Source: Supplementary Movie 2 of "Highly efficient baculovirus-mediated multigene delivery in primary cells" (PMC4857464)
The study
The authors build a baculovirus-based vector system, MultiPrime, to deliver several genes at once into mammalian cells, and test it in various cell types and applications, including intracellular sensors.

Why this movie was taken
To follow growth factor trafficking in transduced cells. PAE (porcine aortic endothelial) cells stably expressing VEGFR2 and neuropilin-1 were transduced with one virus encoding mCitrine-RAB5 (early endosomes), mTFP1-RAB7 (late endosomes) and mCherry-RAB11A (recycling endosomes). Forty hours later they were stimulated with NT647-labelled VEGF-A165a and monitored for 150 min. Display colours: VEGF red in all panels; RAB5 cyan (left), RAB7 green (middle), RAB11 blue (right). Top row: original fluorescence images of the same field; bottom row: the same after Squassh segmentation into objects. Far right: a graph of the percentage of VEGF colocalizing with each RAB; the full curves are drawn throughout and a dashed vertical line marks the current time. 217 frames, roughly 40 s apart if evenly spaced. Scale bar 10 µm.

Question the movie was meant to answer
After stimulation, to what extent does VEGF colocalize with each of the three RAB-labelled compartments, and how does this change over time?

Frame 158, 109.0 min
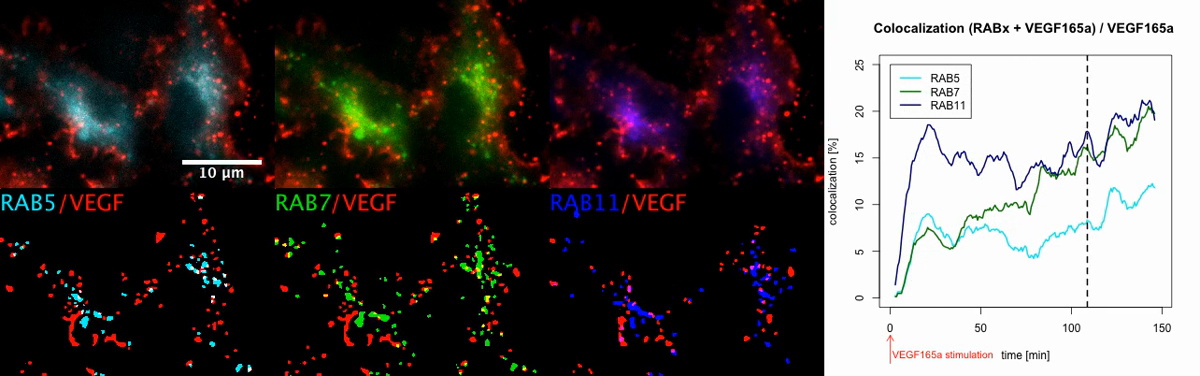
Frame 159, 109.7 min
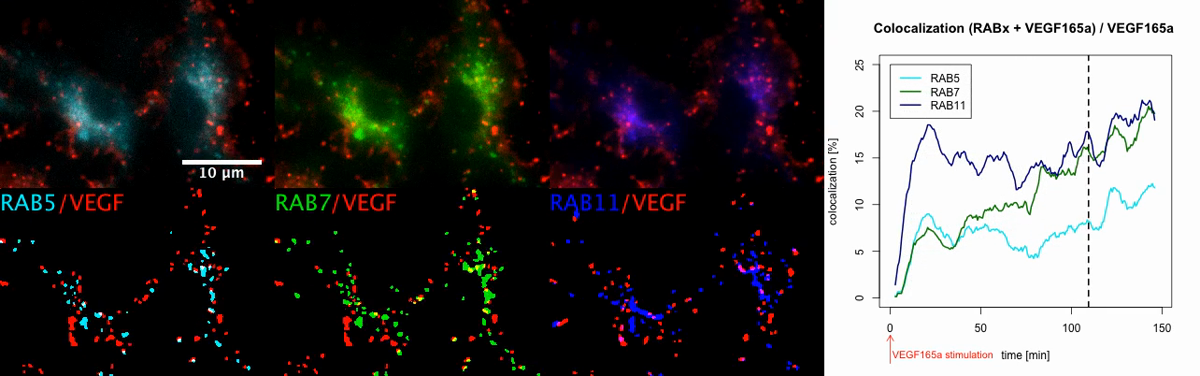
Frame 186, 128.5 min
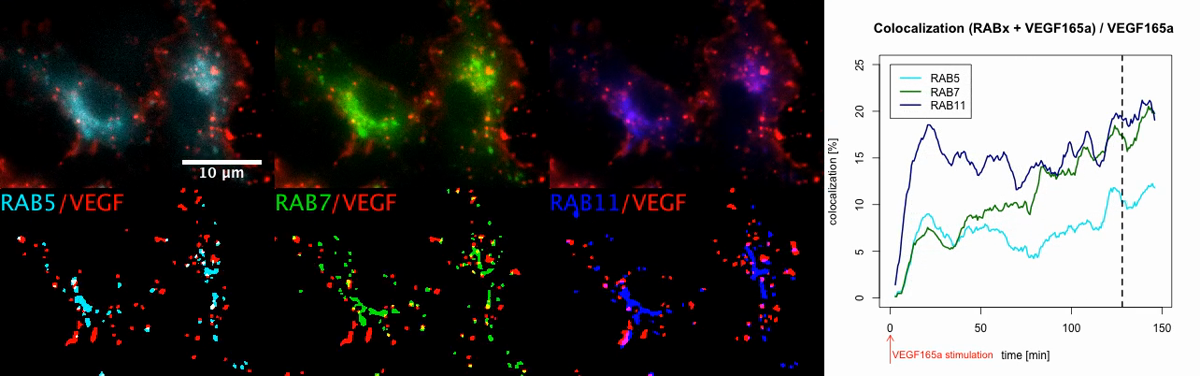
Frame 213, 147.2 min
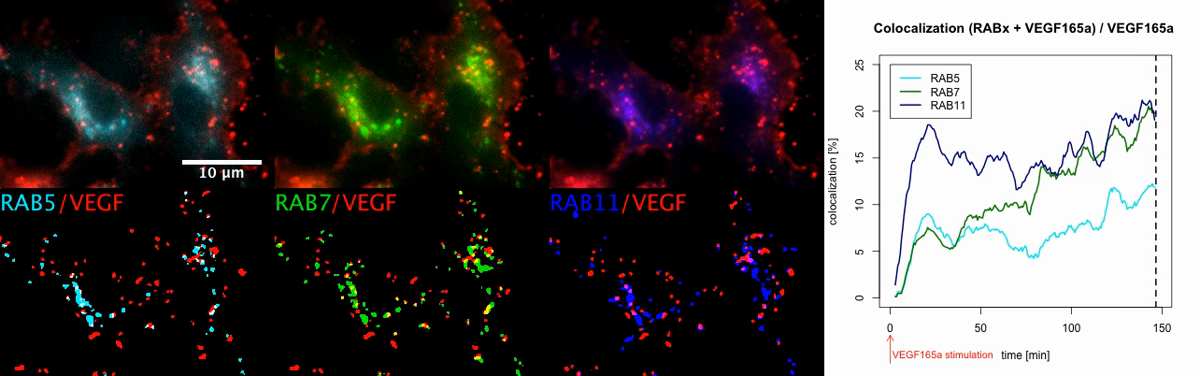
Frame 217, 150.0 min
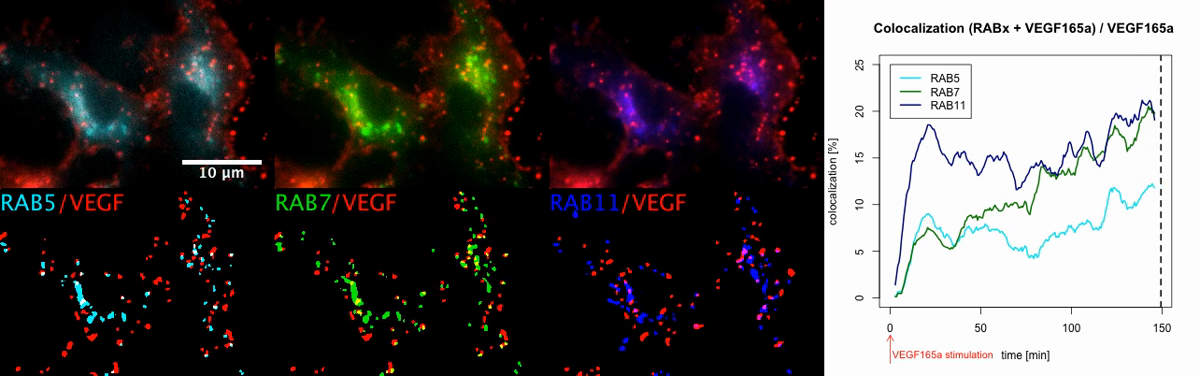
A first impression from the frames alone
Much of the RAB-overlapping VEGF seems to be counted in more than one RAB compartment. Seen: late in the movie the plotted shares add up to about 50% (RAB11 and RAB7 about 20% each, RAB5 about 12%), while my earlier measurement put about 70% of segmented VEGF area outside all three RABs. If both describe the same objects, only about 30% overlaps any RAB, so each overlapping area is counted about 1.7 times on average. The RAB5, RAB7 and RAB11 structures below the left nucleus also have a similar crescent outline near the end, and one object at the right cell's upper edge overlaps all three around 52 min. Inference: the three curves would not then be three separate pools. Possible causes are endosomes with mixed RAB domains, overexpressed RABs spreading to wrong membranes, mCitrine/mTFP1 bleed-through, or unresolved crowding.

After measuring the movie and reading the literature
VEGF's three RAB pools overlap in one field
In the one filmed field (two cells), about half of the VEGF area that overlaps any RAB marker late in the movie overlaps two or three of them, because the marker images themselves largely coincide, so the three plotted curves are not three separate shares; why the markers coincide was not tested.

What cannot be tested here comes first: there are no single-RAB controls, no endogenous staining and no super-resolution, so the cause of the overlap is open. Evidence is one field with two cells.

The movie asks how much VEGF sits in early (RAB5), late (RAB7) and recycling (RAB11) endosomes, and its three curves invite reading as three destinations. The first reader suspected that much of the VEGF is counted more than once. In this field that is right.

I aligned the segmented panels and split VEGF area into exclusive classes. Late, 32% overlaps any RAB, each covered area is counted 1.70 times, and 49% of it lies in two or three RABs, far above a shifted-mask null in 30 of 30 late frames (0.49 vs 0.13). Both cells agree; by object, 499 of 873 covered object-observations are multi-RAB. The limit is equally clear: by area half is still single-RAB, only 14 of 30 late frames reach half, and in frames 13-48 the share is 28%. The curves follow this field's slow trends but not its minute-scale changes. The 52-min triple object is real.

A compositing fault matters to anyone overlaying the panels: from frame 130 the segmented RAB11 panel runs one frame ahead, which lowers the apparent overlap.

The marker images themselves coincide: late, 72% of RAB5 area lies in RAB7 and 62% in RAB11, against 13-15% after micrometre shifts, mostly the same with and without VEGF. VEGF appears to sample a shared pool. Overlap is weaker away from the nucleus, so crowding contributes; the RAB5-RAB7 pair is tightest, so bleed-through may too, though it hardly explains RAB11. Part of the rise coincides with a picture break at frame 108/109.

The one other movie, COS7 with the same fusions, has a multi-RAB share of 16-28%, so the measure can find mostly separate markers. But its fold enrichment over chance is similar and its view is a sparser cell margin, so it is a contrast, not a control.

The passages read do not discuss RAB-RAB overlap; by eye Fig. 2b shows several shared Rab5/Rab7 rings. Overexpression-driven marker mixing and natural perinuclear Rab clusters are published. What is left as new is a count for this movie: about two thirds of the late RAB11-overlapping VEGF (12.6 of 18.5 points) also overlaps RAB5 or RAB7, so the RAB11 curve alone does not isolate recycling.

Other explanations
1) mTFP1/mCitrine bleed-through (main cause about 20%, contributor about 40%). For: RAB5-RAB7 is the tightest pair, r 0.87; RAB5/RAB7 ratio at RAB7 peaks has a floor near 0.33-0.39; Olympus filters are unspecified. Against as sole cause: mCherry-RAB11 overlaps RAB7 and RAB5 too; ratios vary widely (0.39-1.13; RAB11/RAB7 0.14-1.14); Movie 1 with the same fluorophores does not show it, though its exposures may differ.

2) Unresolved crowding or out-of-focus light (main cause about 25-30%). For: perinuclear peak, cell-wide haze. Against: 1-1.5 µm shifts remove most overlap; small RAB5 and RAB11 objects mostly overlap as much or more than whole masks (late 5-in-7 0.81 vs 0.72), but small RAB7 objects slightly less (7-in-5 0.40 vs 0.45). The shift null does not exclude crowding below 1 µm.

3) Curves from other cells: unlikely but not excluded (poor detrended match); the class split does not depend on them.

4) Misregistration or the frame slip: excluded as a cause; slip lowers overlap.

5) VEGF progressively entering hybrid endosomes: weak. Multi-share rises 0.28 to 0.49, but independence also predicts a rise (object level 0.21 to 0.31), and RAB5-in-RAB7 goes from 0.59 to 0.70 across the frame 108/109 picture break, so part may be an imaging or segmentation change.

6) VEGF dye leaking into RAB channels: unlikely; 68-79% of VEGF lies outside every RAB, and a bright VEGF corner has modest RAB signal, though not zero (green 10-16 against red 42-57).

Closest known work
Nearest: PMC13102219 (opened by passages): overexpressed Rab11 and LAMP1 colocalize up to 90% in HeLa, none at endogenous levels. Same: tagged recycling and late markers sharing structures. Differs: LAMP1 not RAB7, transfected HeLa, no VEGF, endogenous control done.
PMC5367080 (opened by passages): antibody-stained dendritic cells show a pericentriolar cluster with Rab5 and Rab7 almost completely overlapping, with Rab11 areas. Same: perinuclear multi-RAB pool with cargo, without overexpression. Differs: MHCII, fixed dendritic cells.
PMC4092869 (opened by passages): VEGFR2 in HUVEC overlaps GFP-Rab4a, not GFP-Rab11a; suggests Rab11 recycling may depend on NRP1. Differs: receptor staining, one tagged RAB at a time.
PMC7239660, PMC11914609: abstracts only; Rab5-to-Rab7 conversion makes some double-positive endosomes expected.
Left as new: only the count, for this one movie, that the three published VEGF curves share about half of their covered area late on, plus the one-frame panel slip. The 10 searches match titles and abstracts only.

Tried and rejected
Wrong 250 px panel pitch, redone at 275 px. A different VEGF channel in the RAB11 panel: rejected, it is a one-frame slip. My first check of the 52-min object missed it because of a crop below row 218; repeated higher, it is there. Pure perinuclear crowding: only partly explains it. My earlier '4-7 fold' over the null is corrected to 3.7-5.5 late. Movie 1 comparison weakened: its RAB5-in-RAB7 overlap is also about 5 times its own null (0.11 vs 0.02), so what differs is absolute overlap, not fold enrichment; its panel is one cell's margin at lower sampling and higher noise, with sparser RAB objects (0.8-1.5% vs 1.8-2.8% of area late). Fig. 2b could not be measured in pixels.

